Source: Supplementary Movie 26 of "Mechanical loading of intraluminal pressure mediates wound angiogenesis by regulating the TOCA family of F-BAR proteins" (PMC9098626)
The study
The authors study how mechanical forces and actin-regulating proteins affect endothelial cells (ECs, the cells that line blood vessels) as vessels grow or are repaired. They use live zebrafish and human ECs sprouting in a microfluidic chip. One protein examined is Toca1, a membrane-binding F-BAR protein of the TOCA family.

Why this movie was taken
It follows Toca1 during normal development, without injury or drug. It shows intersegmental vessels (ISVs) in the trunk of a living, anaesthetised Tg(fli1a:EGFP-toca1);(fli1a:lifeact-mCherry) embryo, from 23 hours post fertilization. The fli1a promoter drives both markers in ECs: EGFP-Toca1 (green) reports Toca1 location, and Lifeact-mCherry (red) labels F-actin. From the colours, the panels are green alone (left), red alone (middle) and merged (right). Frames are confocal z-projections; the methods give one every 15 min for 6.5 h. The printed clock runs from 0 to 6 h 30 min. The scale bar has no printed length; the related still figure uses 10 µm for its main images.

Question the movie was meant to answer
Where is EGFP-Toca1 in the ECs of a developing ISV over time, and how does its distribution relate to that of F-actin?

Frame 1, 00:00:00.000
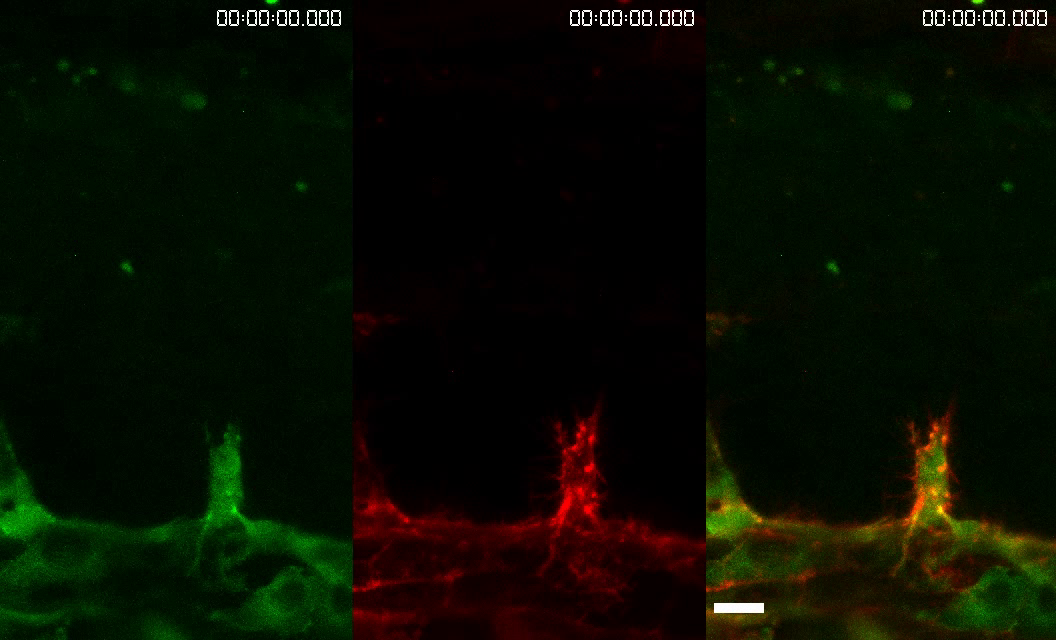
An endothelial tip cell is leaving the dorsal aorta to start an intersegmental vessel, and it is still a short, blunt sprout with most of the path toward the dorsal side of the embryo ahead of it. In zebrafish trunks, VEGF signalling selects such cells; they climb between the somites, followed by stalk cells, then join neighbouring sprouts dorsally and form a lumen. Branched actin drives protrusion, bundled actin supports filopodia, and actomyosin pulls on junctions and the cell cortex. F-BAR proteins such as Toca1 bind curved membrane and can recruit N-WASP, and through it Arp2/3, so Toca1 could link membrane shape to local actin assembly.

Lifeact shows F-actin concentrated in this sprout: fine filopodia project from its front and flanks, bright clusters lie along its body and edges, and strands at its base run back into the aortic wall, perhaps where it remains attached. EGFP-Toca1 instead fills the cell body rather evenly, as expected for a mainly cytosolic pool, and is faint in most filopodia. The two overlap most at the sprout's base, though thicker cytoplasm there could contribute. A neighbouring sprout has also emerged. The movie can now test whether Toca1 joins particular actin structures as the vessel grows.

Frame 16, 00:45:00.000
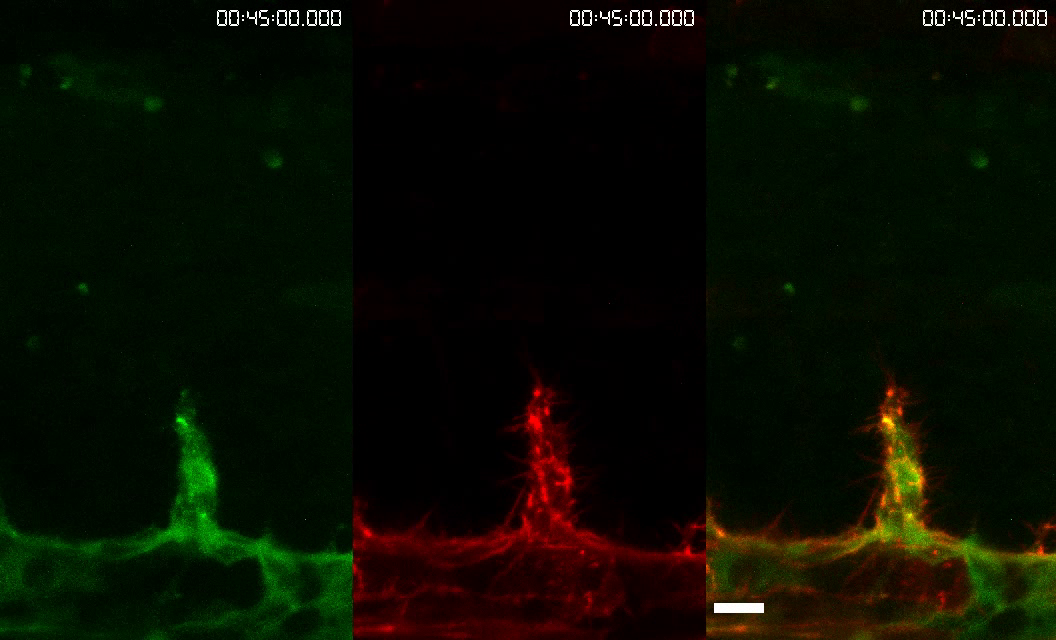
The tip cell has become polarised: its blunt front has narrowed into a tapered leading process, and the sprout is longer. Its front barely advances in the first 15 minutes; most of the extension comes afterwards. Filopodia point ahead and bristle from both flanks, while Lifeact shows dense F-actin clusters and strands along the body, strongest at 30 minutes. Actin assembly probably pushes the front, while actin strands spreading from the base into the aortic wall may anchor it.

EGFP-Toca1 is no longer evenly spread. A bright spot appears near the front at 30 minutes and is stronger at 45, just behind the tip and overlapping F-actin. Because it outshines the thicker cell body, it suggests local recruitment, perhaps to curved membrane where Toca1 could promote branched actin, although folded membrane is possible. Toca1 remains faint in filopodia, so it does not simply follow F-actin.

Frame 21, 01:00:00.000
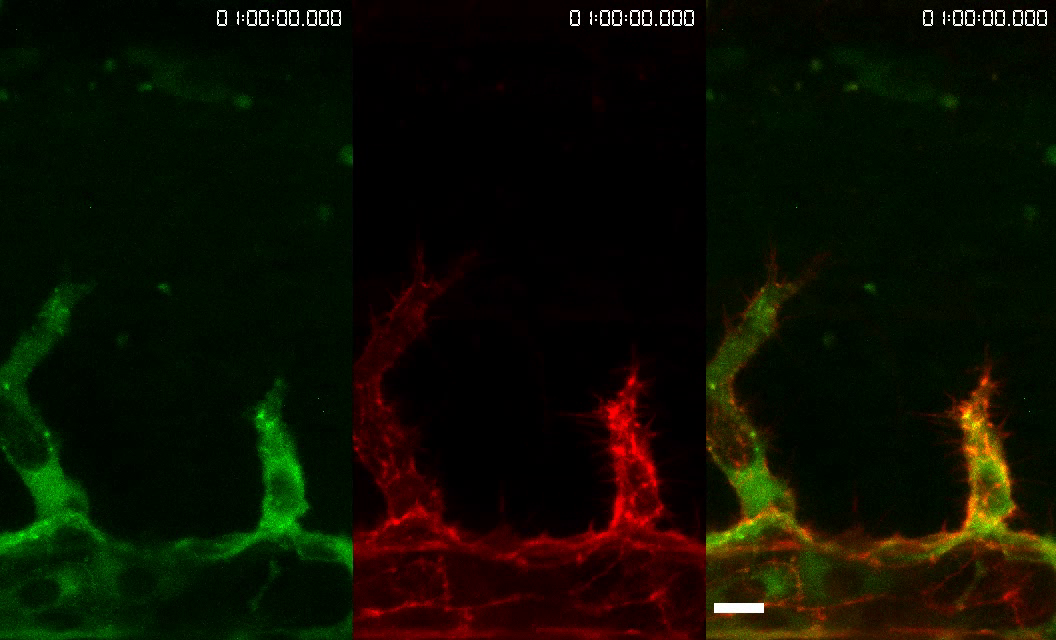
The tip cell keeps climbing, but slowly: its front gains only a few micrometres at most, while its actin cytoskeleton reorganises more clearly. Lifeact now shows a denser F-actin mesh through the upper sprout, and filopodia cluster on one flank just behind the tip. The Toca1 focus persists there, at almost the same height while the front moves past it, but has become several weaker puncta. Recruitment therefore seems dynamic and may mark a site of side protrusion rather than the extreme front. Lower down, an oval that excludes Toca1, framed by F-actin, is probably the nucleus.

The imaging field has shifted along the trunk, revealing a taller sprout that had been out of view; it did not grow in 15 minutes. Its leading process bears long filopodia with little Toca1, while small Toca1 puncta dot its edges. Some match F-actin poorly, so they could be curved membrane or endocytic sites, or junctions, which are unlabelled here.

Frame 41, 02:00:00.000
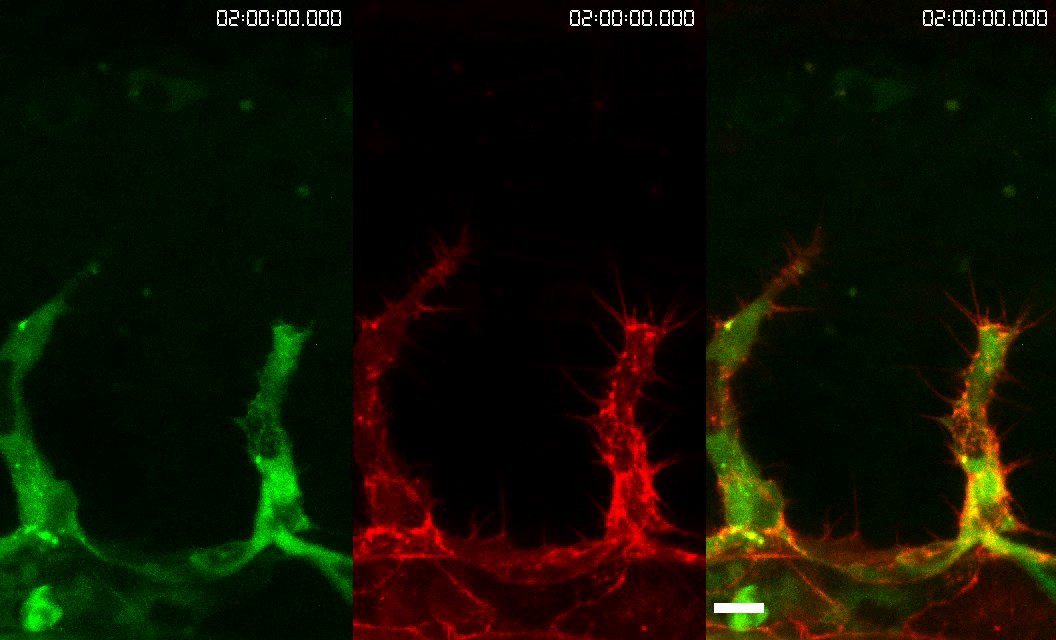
The tip cell of the shorter sprout is climbing in steps: its front barely moves at first, surges between 1:15 and 1:30, then rises slowly as its narrow tip broadens into a blunt end fanned with filopodia. This probably reflects a burst of actin-driven protrusion followed by exploration. The tall neighbour gains little height; it puts out a side branch, loses it by 1:45 and keeps one slender leading process, as if choosing a path.

The shorter sprout's Toca1-marked side protrusion stays at nearly the same height while the front moves on, supporting a local site on the flank. By 2:00 Toca1 there forms a lacy mesh partly matching F-actin, around dim gaps. The nucleus may have moved up here, thinning the cytoplasm and exposing membrane-bound Toca1. Below, a brighter zone with a sharp edge could be a following stalk cell. In the neighbour, Toca1 puncta persist on the flank and gather at the base from 1:30, while filopodia, including those on the aorta, remain Toca1-poor.

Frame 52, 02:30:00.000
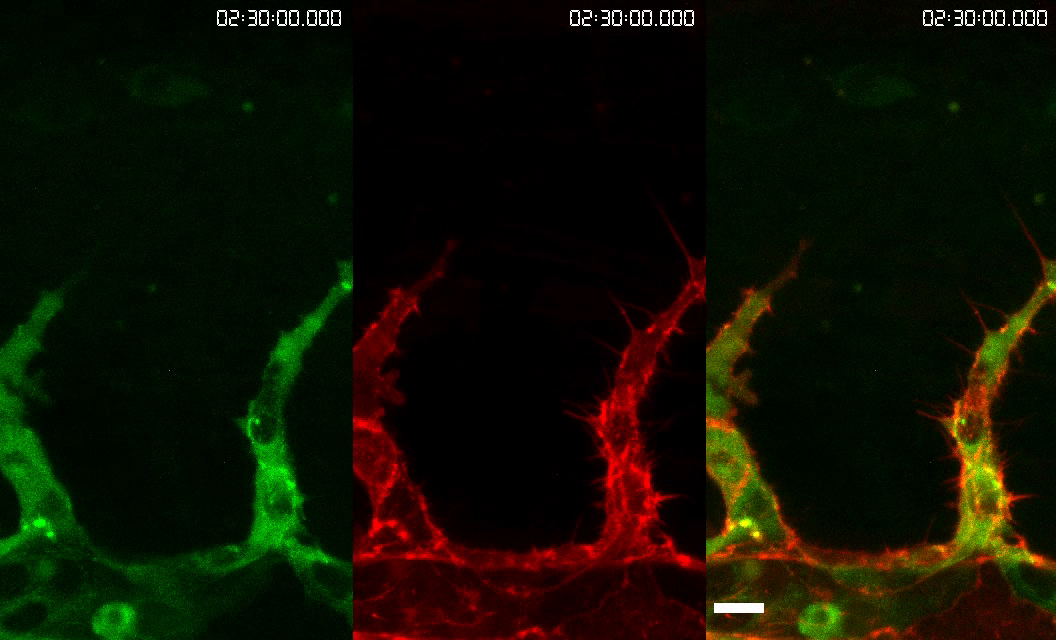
The shorter sprout's tip cell makes another burst forward: by 2:15 its blunt, fanned end has become a slender leading process, angled to one side and tipped with long filopodia. By 2:30 the process has thickened and filled with Toca1-containing cytoplasm, but its front now runs to the edge of the field, so its latest advance cannot be judged. A Toca1 spot in the process overlaps F-actin and keeps almost the same height above the aorta in both frames, about 50 µm if the bar is 10 µm, so it may mark a fixed site rather than the advancing front. Behind, the lacy mesh has resolved into a dark oval edged with a Toca1 hook, with a dim zone reaching up from it, and a second oval lies lower. These are probably two nuclei, which strengthens the case for a following stalk cell.

The taller neighbour changes abruptly and may be dividing. By 2:15 it extends slightly but becomes smooth as it loses filopodia, and its Toca1-poor oval partly fills in. By 2:30 its thin process has withdrawn, lobes bulge from its flank, and a strong F-actin band lies above a rounded, actin-rimmed cell. Dividing cells in these vessels round up, bleb and gather actin at the division plane, though tip filopodia usually persist (PMC4610218). Chromosomes are unlabelled, so ordinary retraction beside an existing junction, perhaps the Toca1 line crossing the sprout at 2:15, is still possible. The Toca1 puncta at its base persist.

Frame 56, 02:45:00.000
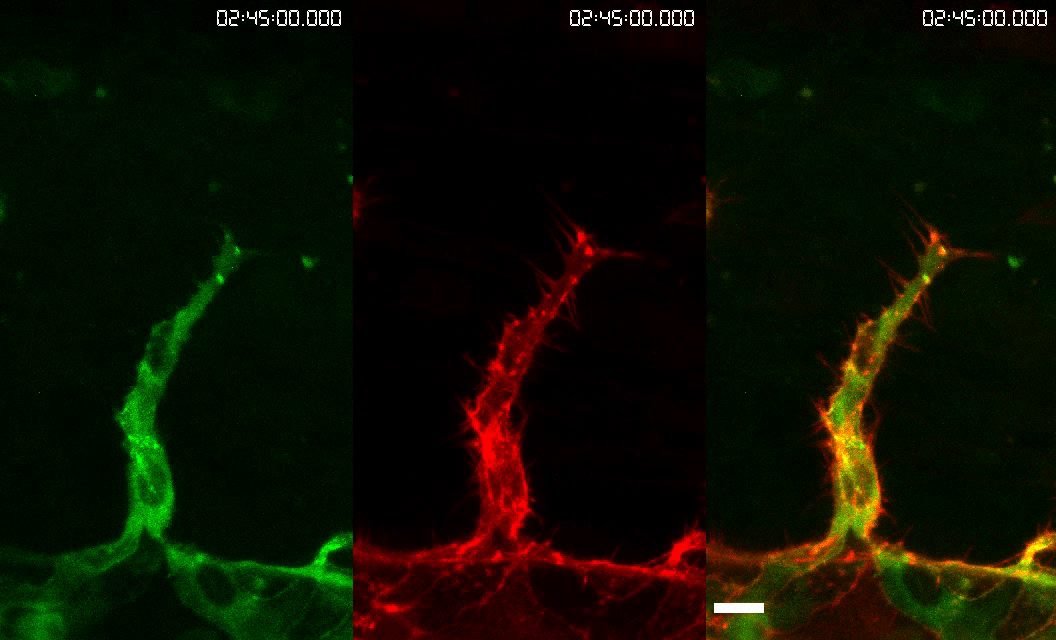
The tip cell's leading process is now seen whole after the field shifts along the trunk, and what is probably its nucleus follows. Its front, about 64 µm above the aorta, splays into filopodia, one reaching sideways; because the field's edge cut it off before, how far it has just advanced is unknown. The upper Toca1-free oval now sits inside the leading process, roughly 15 µm above the oval that had the Toca1 hook, while the lower one stays put. A dim zone had already reached most of the way up at 2:30, so a stretched nucleus may have threaded upward, although two separate compartments are possible. The separation fits a tip cell advancing ahead of a stalk cell.

Between the two ovals, Toca1 puncta and a brighter Toca1 band overlap the sprout's densest F-actin, possibly where the cells overlap and join. Toca1 also marks two spots in the leading process, both matching bright Lifeact: one near the tip, and one about 10 µm behind the front, which is the earlier spot still at nearly the same height. The front has therefore gone beyond that site instead of carrying it along. Most filopodia remain Toca1-poor, which favours recruitment to selected actin sites.

At the aorta, the sprout's base has narrowed and straddles the vessel on two arms, perhaps as cells move upward and stretch their connection.

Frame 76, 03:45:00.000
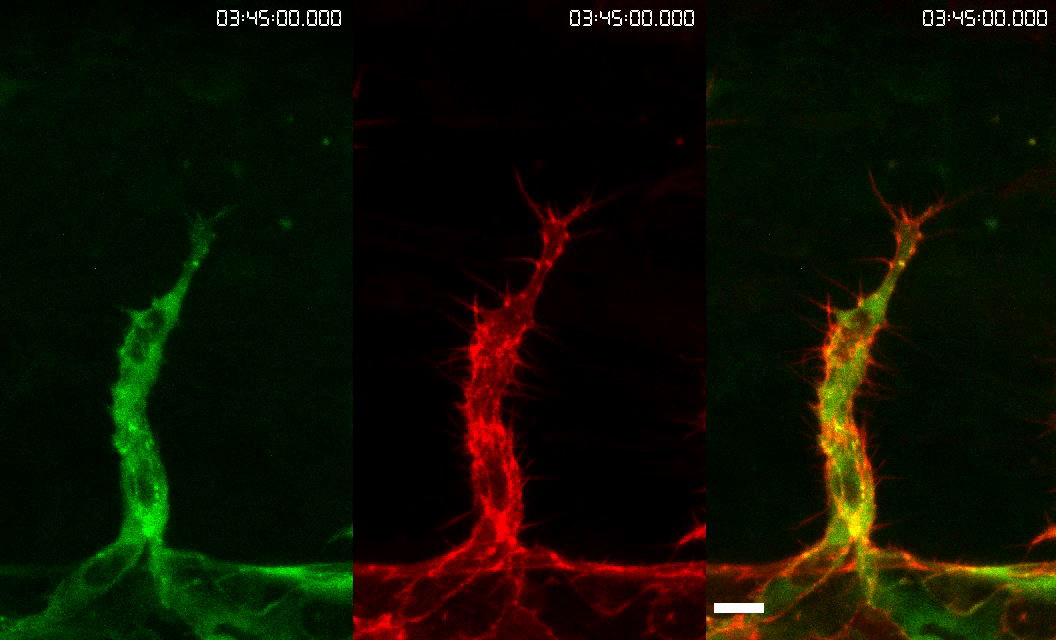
The tip cell pauses, then steers: its front barely advances until 3:30, then gains a few micrometres by 3:45 as the leading process thins and bends more directly dorsally. The sideways filopodium thickens with F-actin at 3:00, then shrinks, and long forked filopodia now probe ahead, so that path was probably tested and dropped. A Toca1 spot at the tip overlaps bright F-actin at 3:15 but is gone by 3:45, pointing to brief recruitment. The spot behind it lasts much longer: present since 2:15, it has risen only from about 51 to 58 µm above the aorta, so it behaves like a stable actin-rich site that the front leaves behind.

The upper dark oval creeps upward, but from 3:30 a Toca1 strand divides it into at least two compartments. These could be one nucleus crossed by an overlapping cell edge, or a nucleus beside another Toca1-free space, so its identity is less certain. The lower oval stays near the aorta. From 3:15, Lifeact shows lengthwise strands flanking it, and by 3:30 Toca1 puncta line its edge. Stretched junctions between overlapping cells could explain this; the narrow gap is probably a nucleus, although an early lumen cannot be excluded.

The base broadens and then narrows again. A Toca1-free oval now occupies one basal arm, perhaps the nucleus of another aortic cell joining the sprout.

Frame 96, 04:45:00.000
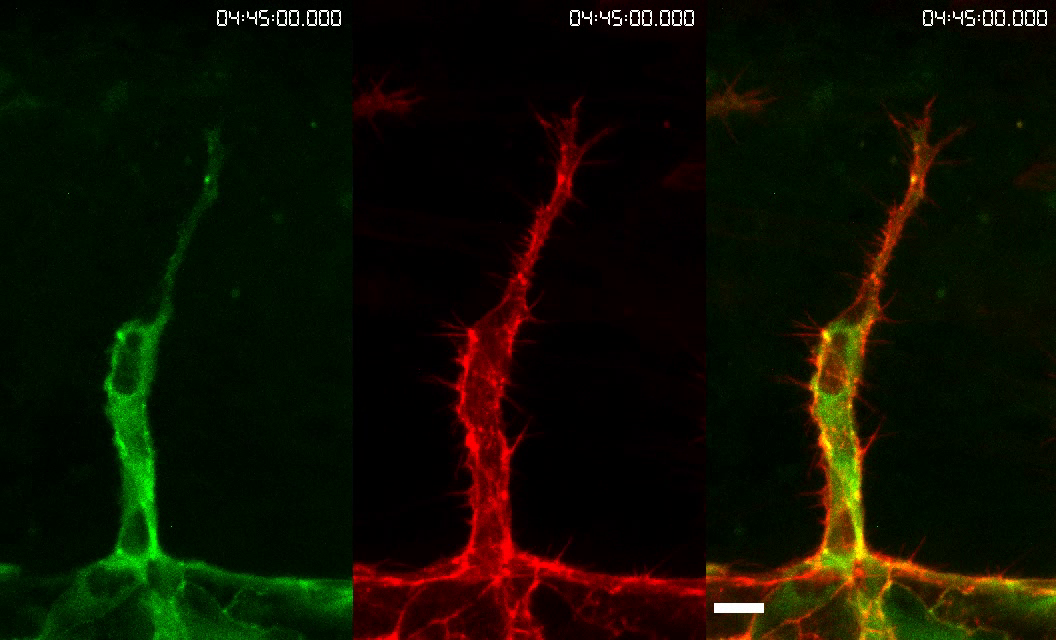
The tip cell drives its leading process dorsally while its bulk stays behind. It gains only 2 to 3 µm per 15 minutes at first, a long filopodium points up at 4:15, the front turns that way by 4:30, and the advance then quickens to about 5 µm by 4:30 and 5 to 10 µm more by 4:45, ending in a fan of filopodia. From 3:45 the process roughly doubles in length and stays thin, yet the probable nucleus does not follow, so growth here is mainly protrusion. A neighbouring cell's actin-rich, Toca1-poor tip now enters at dorsal level, probably a future partner.

F-actin lines the whole process, whereas Toca1 is mostly dim. The long-lived spot is still visible at 4:00 and fades by 4:15; at 4:45 a new one lies just behind the front and overlaps F-actin, again suggesting selective recruitment. At 4:30 Toca1 puncta line up along the mid-sprout flank, partly with F-actin, perhaps marking a junction. The divided upper dark region becomes one large oval between 4:15 and 4:45, as if whatever crossed it moved aside.

The lower dark oval shifts from about 13 to 6 µm above the aorta. At 4:15 and 4:30 a Toca1 strand runs through it, partly matched by F-actin; by 4:45 it is one triangular space framed by lines that converge above it. A nucleus moving back beneath shifting cell edges is possible, but so is an early lumen. The basal-arm oval remains in the aorta, weakening my idea that its cell was joining.

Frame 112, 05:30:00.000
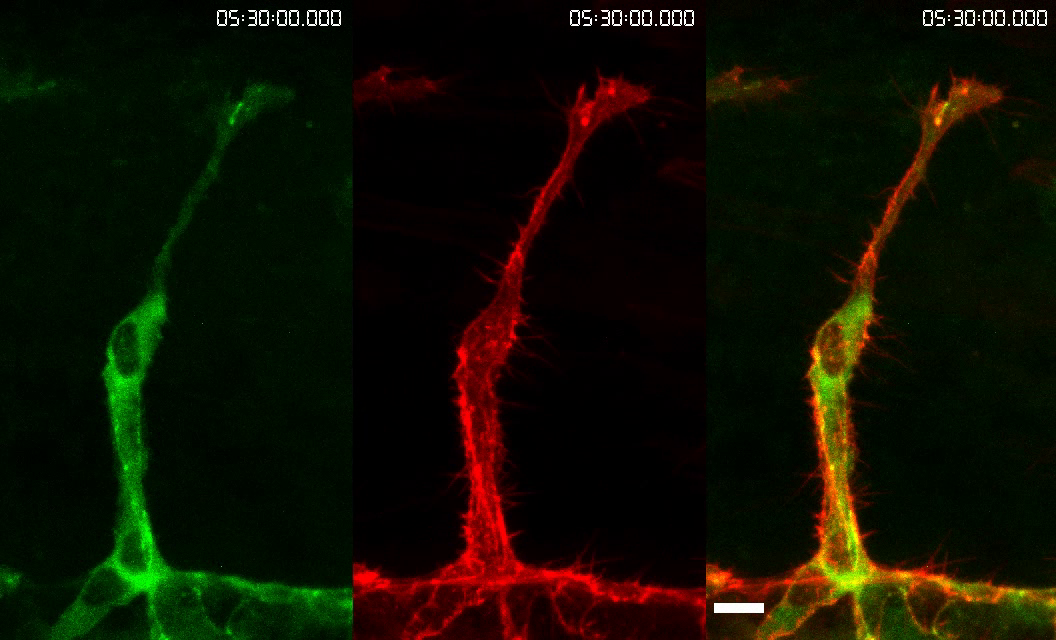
The tip cell reaches dorsal level and switches from climbing to spreading along the trunk. Filopodia fan widely at 5:00, the front gains most of its remaining 10 µm or so by 5:15, and by 5:30 it has nearly stopped rising and pushes a broad lobe sideways. The neighbour's process lengthens toward it at the same level, though no contact is visible. In zebrafish such T-shaped branching precedes joining into the dorsal longitudinal vessel.

The earlier Toca1 spot weakens at 5:00 but stays at nearly the same height, 77 to 79 µm above the aorta, while the front moves on. New puncta appear near the front at 5:15 and form a short streak at the bend by 5:30, overlapping bright F-actin while filopodia stay poor in it. Recruitment may accompany turning, although folded membrane could contribute.

Behind, the shoulder loses long filopodia and tapers as cytoplasm and the probable nucleus edge upward. At 5:15 Toca1 spots and strands briefly divide that oval again; it looks whole by 5:30, so something thin and mobile, perhaps a cell edge, crosses it. The stalk narrows, and lengthwise F-actin strands partly matched by Toca1 lines converge at its base, probably junctions or cables under tension. The lower oval stays small and closed, giving no new support for a lumen.

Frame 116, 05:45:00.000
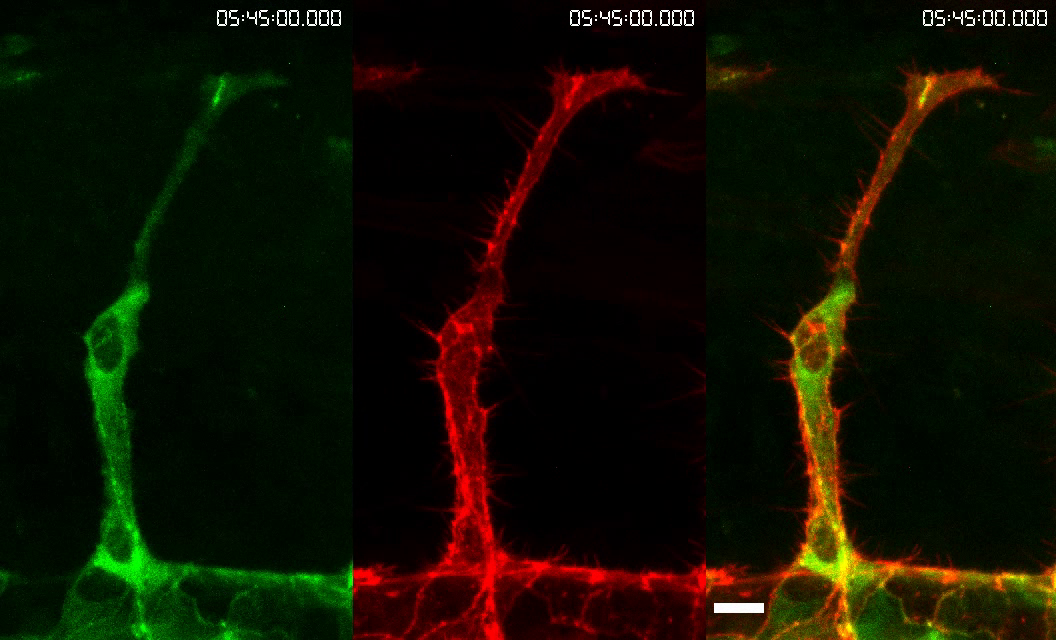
The tip cell is completing its turn along the trunk: its front has stopped climbing relative to the aorta and flattens into a T-like end. The main arm lengthens a few micrometres away from the neighbour seen earlier, whose process gains little, while a shorter corner points toward it. Actin assembly probably now drives sideways spreading. The Toca1 streak brightens but stays where the process meets the arms, overlapping dense F-actin while the arm ends stay dimmer, so Toca1 may support the branch point, or mark folded membrane there, more than the advancing edge.

At the shoulder, a Toca1 line again crosses the Toca1-free oval, as at 5:15, now separating the probable nucleus from an F-actin-rich pocket above it. Its return suggests overlapping cell edges or a junction shifting over the nucleus, though an internalised membrane compartment is possible; it is too small and changeable to call a lumen. In the stalk, lengthwise F-actin strands persist along the flanks and into the base, with fine Toca1 puncta lined up beside them. The lower oval stays rounded and closed, favouring a nucleus.

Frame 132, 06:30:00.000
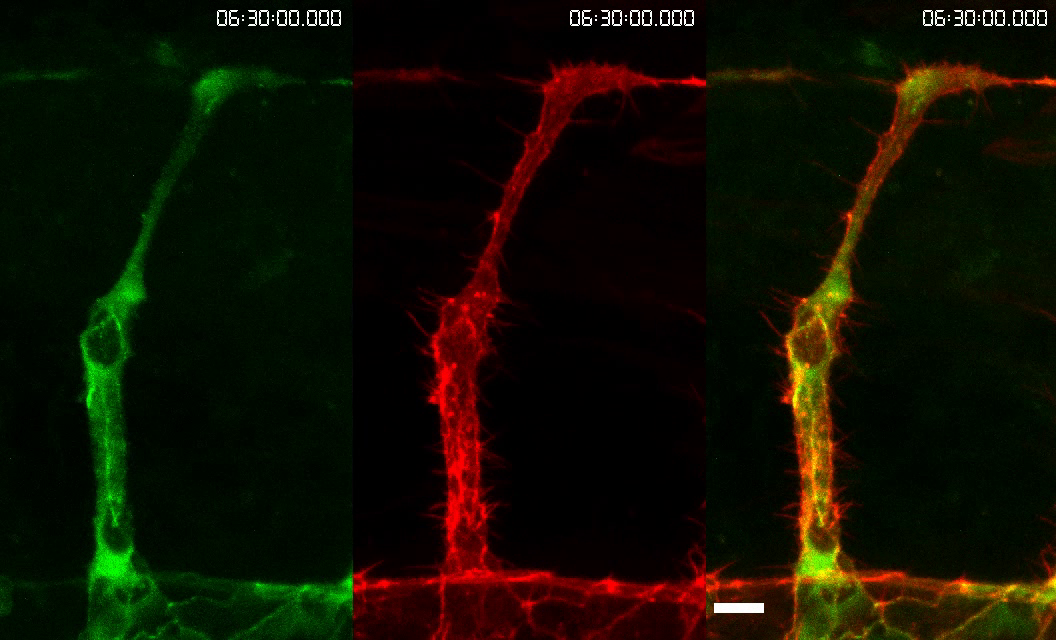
The tip cell now reaches out along the trunk from its T-shaped end and may be meeting a partner. At 6:00 a fine actin process from the main arm nears the field's edge. By 6:15 a separate Toca1-containing patch has appeared at that edge, and by 6:30 it is brighter and longer; a Toca1-poor gap still lies between it and the arm, but F-actin spans the gap. This looks like another cell's tip touching or overlapping the arm, although the other cell lies mostly out of view. On the other side, the neighbour's filopodia come within about 4 µm of the cell's corner filopodia, but a gap remains, so joining there is not shown. The Toca1 streak stays at the same height until 6:15, then fades to a faint remnant as Toca1-containing cytoplasm fills the branch point. Recruitment lasting about an hour during the turn fits this.

In the stalk, a Toca1 line sharpens from 6:00 and by 6:30 runs lengthwise above the lower oval, largely overlapping F-actin. This favours an elongating junction between overlapping cells, although no junction marker confirms it. At the shoulder, the Toca1 line above the probable nucleus persists, and the pocket beyond it remains but shrinks and loses its bright F-actin by 6:30. A lasting line with no widening space again favours a cell edge over a lumen. The cord from the base into the aorta and the basal-arm oval both vanish from view by 6:00, so a change in imaged depth explains this at least as well as rearranged contacts. Filopodia remain largely Toca1-poor.

